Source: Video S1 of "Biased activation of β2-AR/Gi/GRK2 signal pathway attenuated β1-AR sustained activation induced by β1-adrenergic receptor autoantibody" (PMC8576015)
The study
The authors compare how the β1-adrenergic receptor of heart muscle cells responds to its natural ligand norepinephrine (NE) and to an autoantibody against the receptor (β1-AA) found in heart failure patients. They use neonatal rat cardiomyocytes, the mouse cardiac muscle cell line HL-1, and mice.

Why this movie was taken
It is the NE recording, serving as the physiological ligand control; a companion movie shows cells given β1-AA. HL-1 cells were loaded with the calcium dye Fluo-4 (10 µM, 90 min), shown in green and brighter when intracellular calcium is higher, then moved to FluoroBrite DMEM and imaged on a confocal microscope (UltraVIEW VoX). NE is used at 10 µM elsewhere in the paper; the dose for this movie is not stated separately. Single panel, one field of many cells, 150 frames. No clock or scale bar is printed; the frame interval and the frame at which NE was added are not stated.

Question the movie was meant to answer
Does intracellular calcium in HL-1 cells change during NE stimulation, and if so, in which cells and with what time course?

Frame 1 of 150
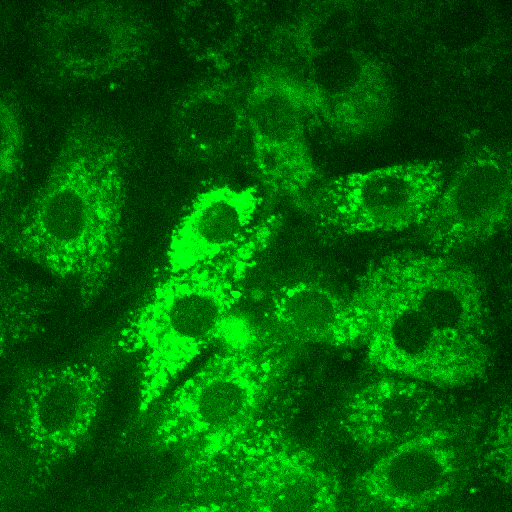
These HL-1 cells, a line derived from mouse atrial muscle, form a patchy sheet of cardiomyocytes in which cytosolic calcium links excitation to contraction. Calcium entering through L-type channels normally triggers ryanodine receptors to release more from the sarcoplasmic reticulum, and SERCA then pumps it back. NE on β1-receptors acts through Gs, cAMP and PKA, which phosphorylates the channels and phospholamban, so both calcium release and reuptake increase. NE can also act on α1-receptors, which release calcium through Gq and IP3. The experiment asks whether NE changes calcium here, in which cells and how fast.

At the start, the cells differ widely in Fluo-4 signal: two adjoining central cells are near saturation, while many neighbours are dim. Fluo-4 is not ratiometric, so this may reflect uneven loading or retention as much as resting calcium, and each cell is best compared with itself. The dye is granular around darker nuclei, including both nuclei of a binucleate cell, so much of it probably sits in organelles such as mitochondria, reticulum or lysosomes. Nuclear signal may therefore follow free calcium more cleanly, and the saturated cytoplasm could hide further rises. One frame cannot show whether any cell is mid-transient, or whether NE is already present.

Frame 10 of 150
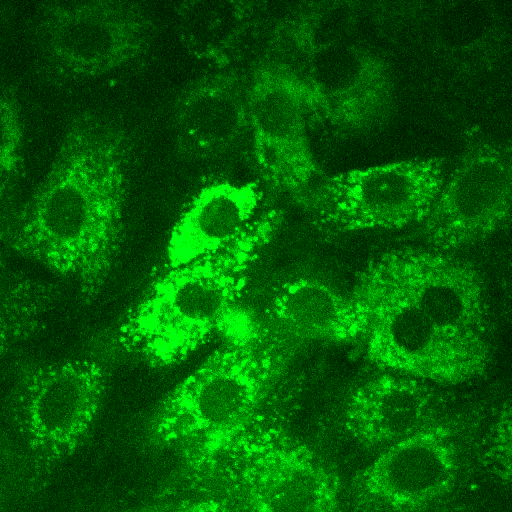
The lower of the two brightest cells pulls in its pointed end, while its neighbours keep their shape. The tip begins to creep back by frame 7, recoils sharply by frame 9 and draws in further by frame 10, about one nuclear diameter in all. The nucleus shifts toward the adjoining bright cell and loses about a fifth of its short axis, and the gap to the cell below widens, so tension has probably been released or increased on one side. The tip may have lost its adhesions and recoiled, or actomyosin may be shortening the cell. A twitch should relax, and this has not done so yet.

No calcium rise accompanies the movement: the cell's nuclear Fluo-4 signal does not brighten, although saturated cytoplasm could hide a change there. Other cells show no clear increase or spreading wave, and many dim by a few percent, perhaps from bleaching or a small focus shift. With one cell moving and the time of NE addition unknown, the retraction cannot be attributed to NE.

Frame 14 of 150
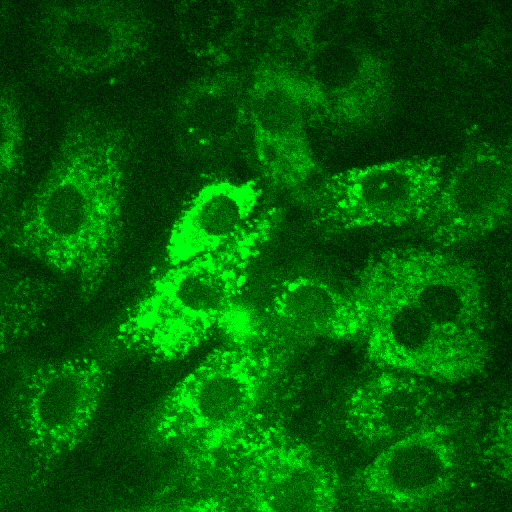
The lower bright cell keeps shortening slowly and still does not relax. Its nucleus moves a little further toward the adjoining bright cell and stays flattened, while its trailing edge creeps inward, both by more than the slight drift shared by the whole field. After the abrupt recoil, this slow phase fits a cell settling into a new balance between actomyosin tension and its remaining adhesions. The lack of re-extension makes a beat-like twitch less likely, though the movie cannot separate lost adhesion from active contraction.

Fluo-4 gives no sign that calcium drives this. The cell's nuclear signal does not rise, and its retracting cytoplasm becomes less saturated and more visibly granular, perhaps because its contents are moving through the focal plane or the dye is bleaching; a fall in calcium is possible but unproven. The other cells, including the binucleate one, hold steady with no transient or wave, so no NE response is detectable yet.

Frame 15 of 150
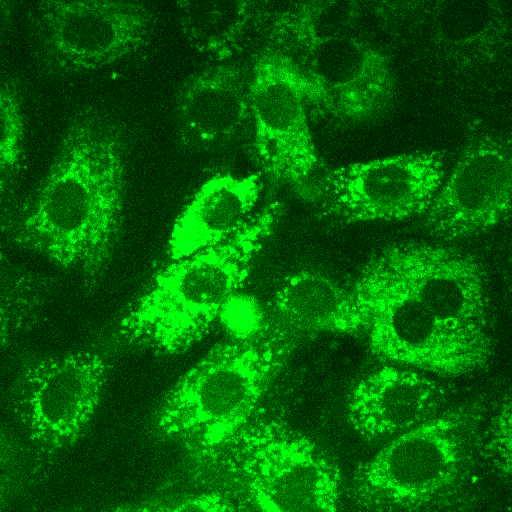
The confocal plane has most likely moved upward through the cells, so this is not clear evidence of a calcium rise. The sheet shifts together in one frame, thick cell bodies gain Fluo-4 signal with sharper granules, and thin margins and the small cell beside the binucleate one lose it. A calcium rise would not move the whole sheet or dim the thin regions. Several nuclei brighten by 10 to 20%, the binucleate cell's less, so a small simultaneous calcium rise cannot be excluded. The companion β1-AA recording is disturbed in a similar way at frames 12 to 14, so both jumps probably mark a handling step such as adding agonist, although nothing in the frame confirms that NE arrived.

Beside the retracting cell, a patch that has been hazy since frame 1 resolves into a bright, smooth-edged sphere without visible granules. It therefore lies higher than the plane used so far, and was there before the retraction. It may be a membrane bleb filled with dye-loaded cytosol or a separate rounded cell or fragment. The retracting cell's nucleus now looks rounder and more mottled, so section height may shape part of its appearance.

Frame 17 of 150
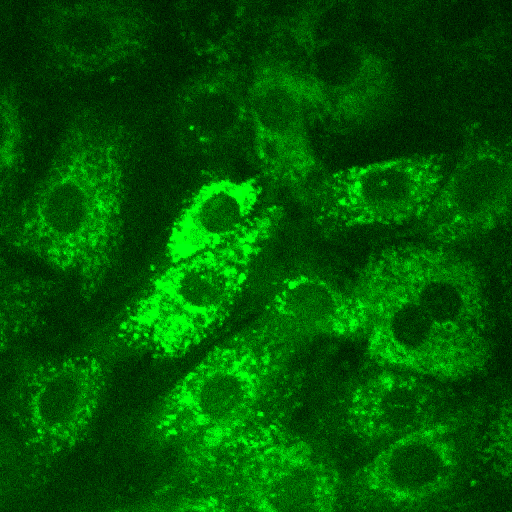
The sphere beside the retracting cell has come away, and this is the one real change between frames 16 and 17. The optical section returns to about its former height: the sheet shifts back, and the granules match frame 14 about as well as nearby frames match one another. Yet the haze that marked the sphere at that height since frame 1 is gone, leaving a dark gap. A sphere still in place should have turned hazy again, so it has probably detached and been carried off, as a loosely attached rounded cell, fragment or large bleb could be by fluid flow. A very rapid collapse is less likely. Together with the sheet's jolt, the loss supports a disturbance of the bath such as adding NE.

The cells probably have not lowered their calcium. Fluo-4 falls across most of the sheet as the plane returns, to a level several percent below frame 14, while the thin regions that dimmed at frame 15 brighten again. A calcium transient ending would not reverse these regions in opposite directions. The binucleate cell's nuclei stay dark, so no NE-evoked rise and recovery can be claimed. The retracting cell remains shortened, with granules overlying its nucleus.

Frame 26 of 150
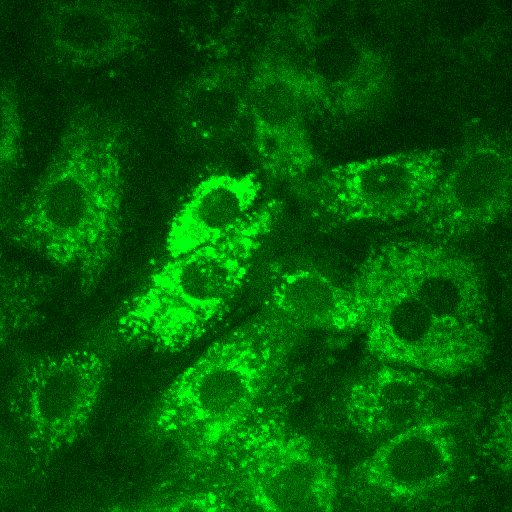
The HL-1 cells hold their calcium steady over this stretch, with no visible response to NE. Fluo-4 in the nuclei, the cleaner readout here, stays low, including both nuclei of the binucleate cell, and no cell flashes or passes a wave to a neighbour. Brief transients could fall between frames if sampling is slow, and stimulation may not have begun.

The retracting cell has nearly stopped shortening: its trailing edge now moves little more than the slow drift shared by the sheet, and it does not re-extend. Tension and its remaining adhesions have probably come close to balance. Its nucleus shifts slightly further and looks rounder, perhaps as it relaxes, but the plane is probably still creeping: another nucleus below the binucleate cell becomes better defined, and faint smooth patches appear beside the small neighbouring cell. Those patches could be blebs or cell edges entering the section, so new blebbing cannot be claimed.

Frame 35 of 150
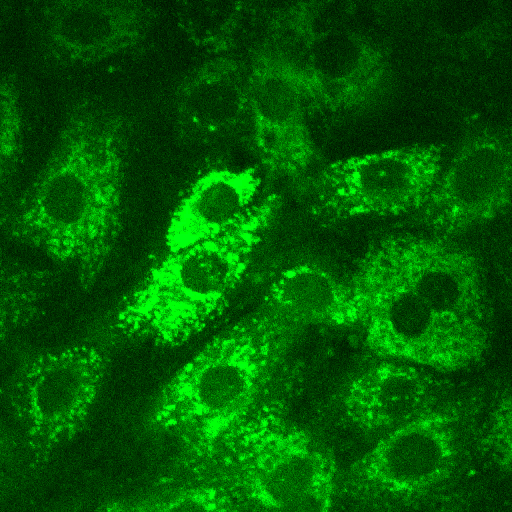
The HL-1 cells show no detectable calcium response to NE. Cytoplasmic Fluo-4 rises by a few percent in many cells, but their granules sharpen at the same time and most nuclei hardly change, including both nuclei of the binucleate cell. Slow movement of the plane into better focus is therefore likelier than a cytosolic calcium rise. In the cell below the binucleate one, a row of granules crosses the nucleus and becomes crisper, which fits this.

The retracting cell has stopped shortening: its trailing edge now moves only with the sheet's common drift. It holds its new shape without re-extending, as expected if remaining adhesions balance its tension, and makes a beat-like contraction unlikely. Its nucleus has rounded up again, so the compression during retraction has largely relaxed.

In the dark gap beside the binucleate cell, one or more small, smooth, round bodies change position while the surrounding cells barely move. This favours loosely tethered blebs or shed vesicles over the fixed cell edges suggested earlier, though different bodies could be entering the plane in turn.

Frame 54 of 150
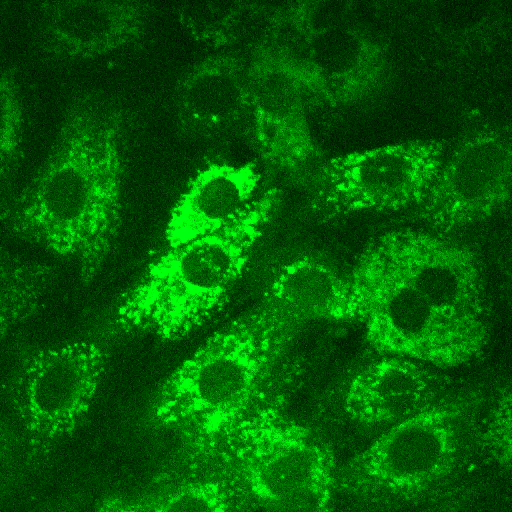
The HL-1 cells complete a slow, small rise in Fluo-4 that peaks around frames 45 to 55. Cytoplasm in most measured cells is then 7 to 11% brighter than just after the plane returned at frame 17, but the small cell beside the binucleate one does not change. Nuclei gain 4 to 8% in the binucleate cell and its neighbours, while nuclei in the upper group, the bright pair and the cells left of the pair gain little or nothing. Free calcium should raise cytoplasm and nucleus together, and granules sharpen over the same stretch, so focal creep is the likelier cause. A small, uneven calcium response cannot be excluded, and no cell flashes or recruits another. Since β1 signalling in cardiomyocytes mainly enlarges beat-linked transients, cells that are not beating might show little change even with NE bound.

The retracted cell holds its shortened shape. In the upper group, one of a cell's two bright granules has travelled several granule widths while the cells around it keep their places, which is probably true vesicle or mitochondrial transport.

Faint, smooth round bodies come and go in the gap beside the binucleate cell and at the edge of the small neighbouring cell. They are probably mobile blebs or shed vesicles, and nothing ties them to NE.

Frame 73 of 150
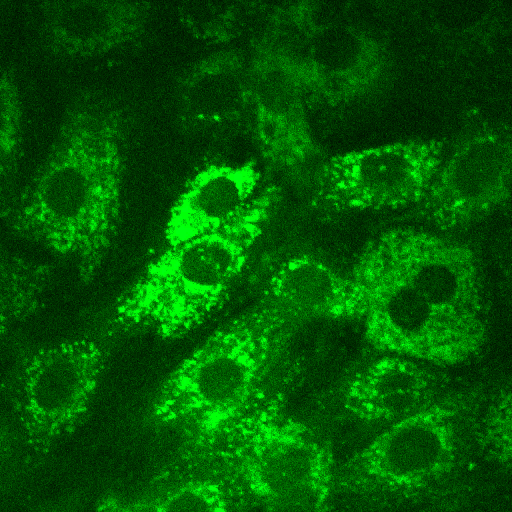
The HL-1 cells dim gradually after their mid-movie peak, with no NE-like flash or wave. The fall is about 5% across most of the sheet and includes several nuclei as well as cytoplasm. Granules stay as distinct as before, so defocus alone does not explain it; bleaching or dye loss is probable, and a small decline in calcium cannot be separated from them with a non-ratiometric dye.

In the upper group, a cell loses some perinuclear haze while its two bright granules begin to draw closer together. The surrounding outlines stay put, so this is probably organelle transport.

The retracted cell stays shortened without re-extending, so its tension and adhesions remain balanced.

Between this cell and the small neighbour, a smooth, faint round body appears by frame 60, then fades and shows up at slightly different positions while both cells stay put. It is probably a loosely held bleb or shed vesicle moving through the plane, though successive bodies are possible. With no calcium event in either cell, nothing links it to NE.

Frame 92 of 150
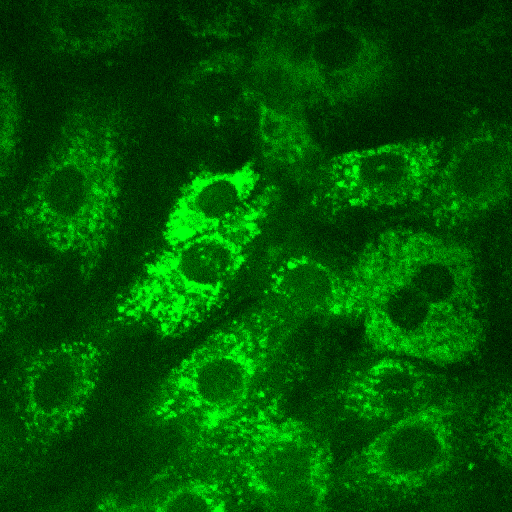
The HL-1 cells continue their slow dimming, with no detectable NE response well past the halfway point. Nuclear Fluo-4 does not rise in the bright pair, the binucleate cell or their neighbours, and no flash or wave appears. Nuclei and cytoplasm decline together by a few percent while granules stay distinct, which fits bleaching or dye loss; a slight calcium fall remains possible.

In the upper group, one bright granule travels to the other. The gap between them narrows steadily from frame 73, and by about frame 88 they are no longer resolved as two, while the target granule keeps its place. This directed approach is probably organelle transport ending in contact or docking; fusion is possible but not shown.

The retracted cell shows no renewed shortening or re-extension, so its tension and adhesions remain balanced. Faint round bodies still come and go around the small neighbour, including briefly at its upper edge near frame 79. These are probably mobile blebs or vesicles, with no calcium change accompanying them.

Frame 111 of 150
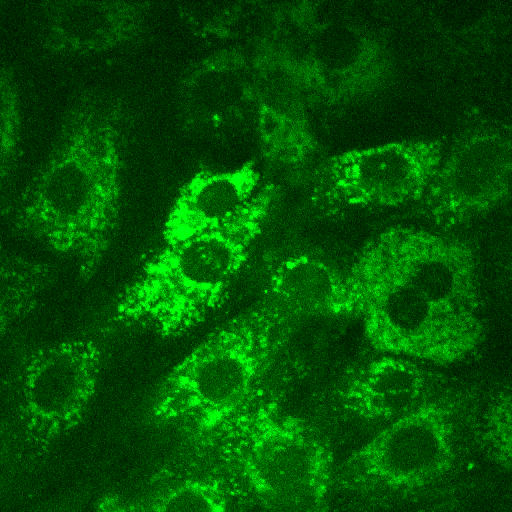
The HL-1 cells show no detectable NE response about three-quarters of the way through. Nuclear Fluo-4 stays low in the bright pair, both nuclei of the binucleate cell and their neighbours, with no flash or wave. The gradual dimming levels off near frame 105, after cytoplasm and nuclei have each lost roughly a tenth of their mid-movie signal, probably through bleaching or dye loss.

Dye-loaded organelles change most. Below the binucleate cell, granules gather into a denser arc along one side of the nucleus, while a row of granules still crosses it. In the upper group, a small granule becomes visible from about frame 94 touching the bright one that its partner had reached, so the two probably docked without fully fusing. In the elongated cell above the binucleate one, a bright spot keeps its place within the nuclear outline; this steadiness suggests a nucleolus or nuclear-envelope fold rather than a roaming organelle. Because surrounding outlines barely move, some of the granule changes are probably genuine transport.

The retracted cell remains shortened, showing no relaxation or renewed contraction.

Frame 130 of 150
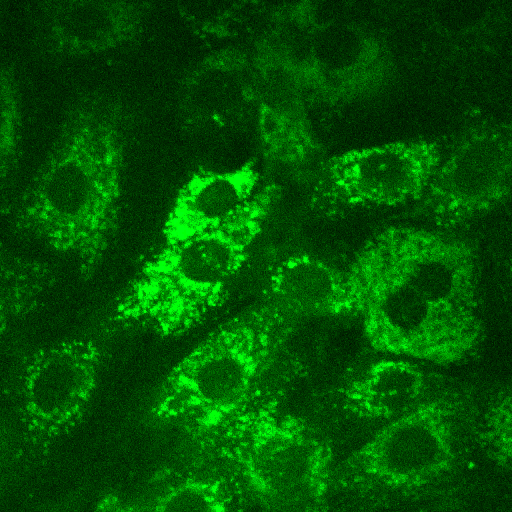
The HL-1 cells hold a steady Fluo-4 level, with no detectable NE response and little recording left. Nuclear signal stays low and level in the bright pair, both nuclei of the binucleate cell and their neighbours, and no cell flashes or starts a wave.

Dye-loaded organelles keep moving. In the upper group, the small granule touching the brighter one swings from below it to an oblique position by about frame 124, so together they look like a short streak; the brighter one stays in place. This fits a vesicle or mitochondrion pivoting on its partner. Mitochondria do travel through HL-1 cells [PMC9139521], whereas the packed structure of adult cardiomyocytes limits such movement [PMC3650619], although these granules are not identified here. In the dim area toward the binucleate cell, the scattered granules persist without building up. A small change in section height could contribute, and none of this requires a cytosolic calcium change.

The retracted cell stays shortened, with no relaxation.

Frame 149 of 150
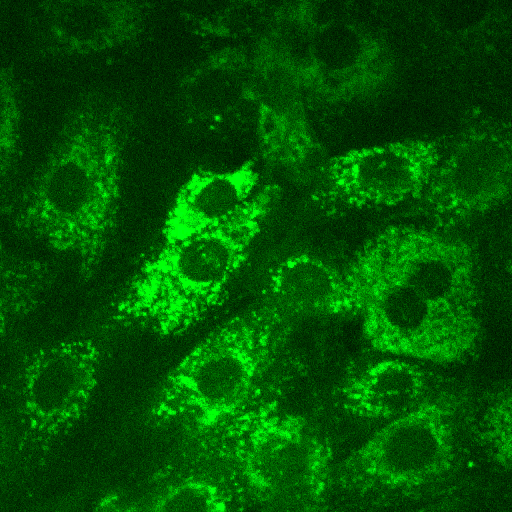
The HL-1 cells reach the end of the recording without a convincing calcium response to NE. Nuclear Fluo-4 stays low in the bright pair, both nuclei of the binucleate cell and their neighbours, with no flash or spreading wave. This argues against a large, sustained calcium rise in these cells, but not against β1 activation itself: cAMP is not measured, the cells are not visibly beating, and brief transients could fall between frames.

Organelles continue to move at a steady Fluo-4 level. In the upper group, the two granules that formed an oblique streak separate: from about frame 134 the smaller one swings back beneath the brighter one and then moves off, until a clear gap lies between them at the end. Their contact was therefore temporary, though a split from a single body cannot be ruled out. The scattered granules toward the binucleate cell remain at similar number, so there is no net delivery into that margin.

The retracted cell never re-extends, which fits lasting shape change rather than a beat.

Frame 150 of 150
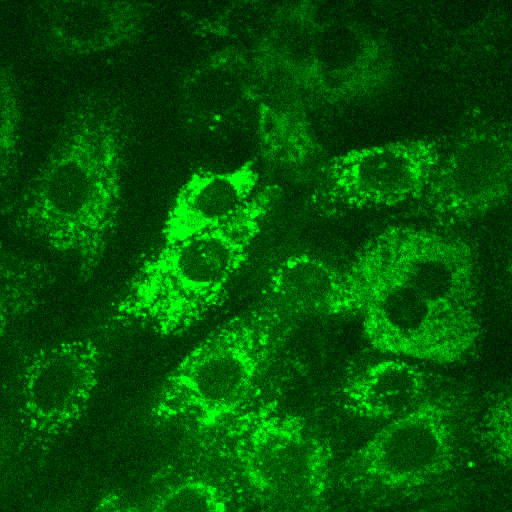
The HL-1 cells do not visibly change in this last step. Nuclear Fluo-4 stays low in the bright pair, the binucleate cell and their neighbours, and the retracted cell keeps its shortened shape. Slight differences in granule brightness and sharpness are no larger than ordinary frame-to-frame flicker, so they show neither a calcium event nor organelle transport.

Over the whole recording, Fluo-4 rose broadly twice. The brief rise at frames 15 and 16 came with a change of plane, probably as the bath was disturbed, and could mask a small, short NE response. A slower rise of 7 to 11% in most cytoplasm followed and peaked around frames 45 to 55, with little or no change in several nuclei and with sharper granules; it then faded to a plateau by about frame 105. Focal creep followed by bleaching probably explains this, but a weak, transient calcium response cannot be excluded. The record argues against a large, lasting calcium rise. It does not show whether NE activated β1-receptors.

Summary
HL-1 cardiomyocytes use cytosolic calcium to couple excitation to contraction. In other work, NE acting on β1-receptors raises cAMP and PKA activity, which mainly enlarges and speeds beat-linked calcium transients. Here the cells show no beating, calcium flashes or intercellular waves, and nuclear Fluo-4, probably the cleaner readout, shows no large or lasting rise.

The lower cell of the central bright pair draws in its pointed end by about one nuclear diameter, mostly between frames 7 and 10, shortens slowly until about frame 26, and never re-extends. Its nucleus is compressed and then rounds up by about frame 35. Lost adhesion or active contraction could explain this.

At frames 15 and 16 the plane jumps upward, then returns at 17. A smooth sphere beside the retracted cell, visible as haze since frame 1, is gone after the return, so it probably detached. The companion recording jumps similarly at frames 12 to 14, so agonist addition may be responsible.

Cytoplasmic Fluo-4 then rises slowly by 7 to 11% in most measured cells, peaks around frames 45 to 55 and fades to a plateau near frame 105. Focal creep and bleaching are the likeliest causes. Dye-loaded organelles keep moving throughout.

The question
The movie answers this partly. No HL-1 cell shows a convincing calcium change attributable to NE. The rise at frames 15 and 16 coincides with the plane jump. The slow rise to frames 45 to 55 is small, and nuclei in the upper group, the bright pair and the cells left of it gain little or nothing, while the binucleate cell and its neighbours gain 4 to 8%. That mismatch, with sharpening granules, favours focus over cytosolic calcium, but a weak transient response is not excluded.

If NE went in at the jump, which is a guess, the cells made no large sustained rise over the following 130 frames. The frame interval is unknown, so no time in seconds follows, and saturation hides changes in the brightest cytoplasm. In the β1-AA companion, signal in most cells steps up at its jump, stays up for tens of frames and then declines, but its plane never clearly returns, so it is not a clean comparison. HL-1 cells are usually cultured with about 0.1 mM NE [PMC9139521], so prior adaptation of the receptors might also blunt a response; unchanged calcium would not show that they were inactive.

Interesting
1. One cell retracts without a detectable calcium rise, before the jump that may mark NE addition, while neighbours hold shape. This could be adhesion failure under existing tension or calcium-independent Rho-kinase contraction. The retraction is certain, its cause is not. Image paxillin and F-actin with and without a Rho-kinase inhibitor, including vehicle controls and a non-saturating calcium sensor.

2. The retracted cell's nucleus is fairly even at frame 1 but carries granules from about frames 12 to 14, and still at 54, 111 and 149. They appear after the recoil and before the plane jump, so retraction probably pushed organelles over the nucleus or folded its envelope. Confidence is moderate, because slow focal creep continues. Z-stacks with lamin and mitochondrial markers would distinguish these.

3. In the upper group, two bright granules approach, become unresolved near frame 88, reappear as a touching pair and separate again by frame 149. This may be a temporary contact between vesicles or mitochondria. The approach is clear; that the same two bodies part again is likely but not certain. Label mitochondria and lysosomes and image faster in three dimensions.

